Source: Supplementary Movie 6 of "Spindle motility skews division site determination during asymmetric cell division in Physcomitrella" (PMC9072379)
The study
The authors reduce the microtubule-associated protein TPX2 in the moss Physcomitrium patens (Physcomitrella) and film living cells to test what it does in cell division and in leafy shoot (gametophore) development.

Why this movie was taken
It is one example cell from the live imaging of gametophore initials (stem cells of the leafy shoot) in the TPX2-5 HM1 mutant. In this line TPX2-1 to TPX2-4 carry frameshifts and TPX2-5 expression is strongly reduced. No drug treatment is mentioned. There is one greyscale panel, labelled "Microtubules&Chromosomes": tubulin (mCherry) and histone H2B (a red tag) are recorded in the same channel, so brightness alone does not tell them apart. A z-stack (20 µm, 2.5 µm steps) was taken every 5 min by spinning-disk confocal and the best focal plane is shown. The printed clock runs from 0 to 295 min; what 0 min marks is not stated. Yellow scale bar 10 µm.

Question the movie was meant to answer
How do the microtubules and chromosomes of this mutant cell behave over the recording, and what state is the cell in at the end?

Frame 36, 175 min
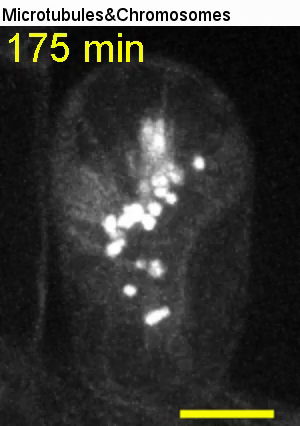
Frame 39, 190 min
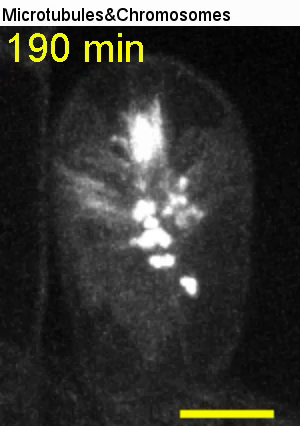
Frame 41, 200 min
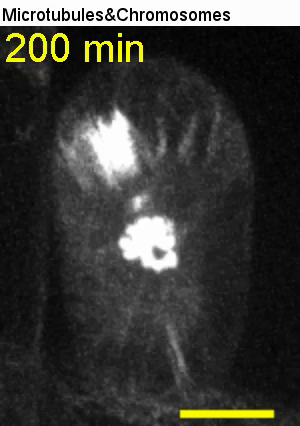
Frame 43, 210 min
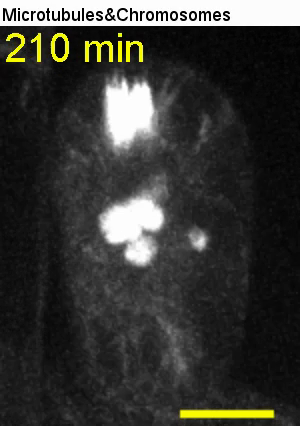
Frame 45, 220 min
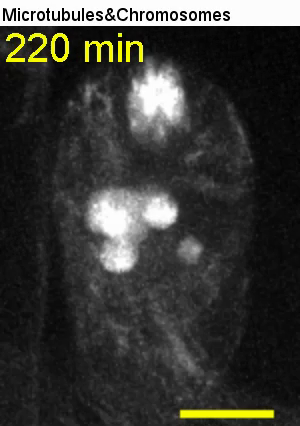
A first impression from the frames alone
Scattered chromosomes collapse into one rosette within about 10 min, just as the tipward array detaches and densifies: an abrupt global switch after about 195 min of mitosis. Seen: at 190 min pieces span about 12 µm; at 200 they form a tight lobed cluster about 6 µm across with a small dark hole, and they do not scatter again. In the same interval the array becomes a dense block clear of the chromosomes and fine bundles appear across the apical cytoplasm. Established: Cdk1 inactivation changes both microtubule dynamics and chromosome surface properties; in animal cells chromosomes actively cluster at exit. Inference: the final gathering may be a different process from the earlier pulling cycles, namely exit-driven clustering as microtubules release chromosomes, by slippage or late checkpoint silencing. The dark hole could be excluded cytoplasm or a transient tubular arrangement.

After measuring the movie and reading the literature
Scattered chromosomes regather as failed moss mitosis ends
In one moss cell whose spindle failed, the scattered chromosomes drew together over roughly 20 minutes into a lobed nucleus while a dense block of microtubules pulled free of them, which looks like the cell leaving mitosis without dividing its chromosomes.

A moss cell short of TPX2 spends about three hours in a failed mitosis with its chromosomes strewn around mid-cell. Does it then switch abruptly, gathering them as its microtubule array lets go? The cause cannot be tested here: there is no cell-cycle marker and no drug. This is one cell.

The gathering is real. Span falls from 12.1 um at 190 min to 7.9 um at 200 and radius of gyration from 3.24 to 2.02 um; six pieces become one main body. This holds across thresholds and cuts. The chromosomes never return to many pieces; they smooth into lobes from 210 min and swell into a nucleus. A dark hole at 200 min is gone by 210 and is not empty.

The 'abrupt switch' is overstated. The contraction runs over about 180-200 min. An apparent jump at 180-185 depends on one far piece and disappears without it. The array densifies from 185 min; its gap to the chromosomes starts at 190 and is complete by 210. An earlier gathering at 105-110 min was nearly as strong, then re-scattered. The last one stands out because it lasts and decondensation follows. A satellite stays outside. One chosen plane and 5 min sampling limit finer ordering.

Supplementary Movie 7 is the independent test, with tubulin and histone in separate colours. In its one collapse cell a dense tubulin block still holds chromosomes at 134-138 min, is clear by 142, grows, and opens at the cortex by 166-170 as chromosomes round up. So a block leaving the chromosomes and then nuclear rounding is seen in 2 of 2 scattered cells. One rosette is seen in 1 of 2: the Movie 7 chromosomes merged locally into several nuclei.

Mitotic exit without segregation is likely (0.8). Exit-specific adhesion is a guess (0.3). Traction is similarly likely (0.35): contraction starts while the array is attached, although the two centroids then move apart, 6.2 to 11.0 um at 185-200 min.

The paper reports collapse, cytokinesis failure and multinucleation (2 of 19) but not the regathering; Figs 4-8 and Supplementary Fig. 4 do not show it. Nearest opened work, PMC6433463, shows phragmoplast-like arrays in moss whatever the missegregation; PMC8786303 reviews exit clustering in animal cells. What is left as new is one cell whose scattered chromosomes regather as the array leaves, a modest case of known behaviour. More two-colour collapse cells, with microtubules removed at exit, would decide it.

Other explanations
1. Traction by the array pulls pieces together and exit freezes them. For: contraction begins (180-190 min) while array and chromosomes are joined; similarly fast gathering at 105-110 min. Against: at 185-200 min the chromosome and array centroids move apart, 6.2, 10.4, 8.6, 11.0 um, while Rg keeps falling; but array movement and plane choice affect this. Traction from dim, unseen bundles is not excluded. About 0.35 as main gathering cause; compatible with exit.
2. Exit-triggered adhesion or envelope cross-bridging, as in animals. For: persistence, lobes, local merging in both scattered cells. Against: no global gathering in Movie 7; onset before full detachment; no marker. About 0.3.
3. Confinement by cytoplasm and vacuole, or actin flow. No actin channel in this movie; the actin data (Movie 5, Fig. 6) are of cells with bipolar spindles. Not testable. About 0.2.
4. Focal-plane choice makes pieces look gathered. For: one far piece at 180 min drives the largest step; stack step 2.5 um. Against: chromatin area does not fall (15.1 to 20.6 um2, 190-200 min) and the state lasts about 95 min. About 0.05 for the event; likely contributes to step size. The remaining 0.1 is unassigned.
5. The hole is trapped cytoplasm, a nucleolus or a tubular arrangement: cannot tell.

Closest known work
Nearest opened: PMC6433463 (Kozgunova 2019): moss kinetochore RNAi; microtubules form phragmoplast-like structures 'in every cell, regardless of the severity of chromosome missegregation', with cytokinesis failure and polyploidy. Same: phragmoplast-like array and failed division despite missegregation. Differs: there chromatids segregated with lagging chromosomes. Left as new: one cell in which long-scattered chromosomes regather around the time the array leaves them.
PMC9072379 (source, opened): outcome reported, not the regathering.
PMC8786303 (Ki-67 review, opened): animal chromosomes cluster at chemically induced exit, Ki-67 dependent, excluding cytoplasm (reports Cuylen-Haering 2020, not opened). Differs: animal cells, cause tested.
PMC5371999 (opened, passages): land-plant phragmoplasts normally start at sister separation; without augmin they vanish before the cortex.
PMC11835388 (abstract only): BAF cross-bridging gives one nucleus in animals. PMC3149067 (abstract only): scattering after long metaphase arrest, relevant to the earlier scatter.

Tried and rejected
Whole-field Rg: contaminated by the saturated array; redone with it excluded. My own first correction, that the largest contraction is at 180-185 min, did not survive removing one far piece and is withdrawn. Piece count alone: focus-dependent and also 1 at 110 min. 'Unique by speed': rejected. 'Empty hole': rejected (minimum 95). Fine bundles as a new feature: similar apical bundles appear after bipolar division of the same mutant in Movie 3 and Fig. 5a. Movie 7 chromosome Rg: panel cropped at the left, not used. Comparison: Movie 7 multipolar panel, block grows between chromosome masses that round up. Searches found no plant report of regathering from scattered chromosomes; open titles and abstracts only.

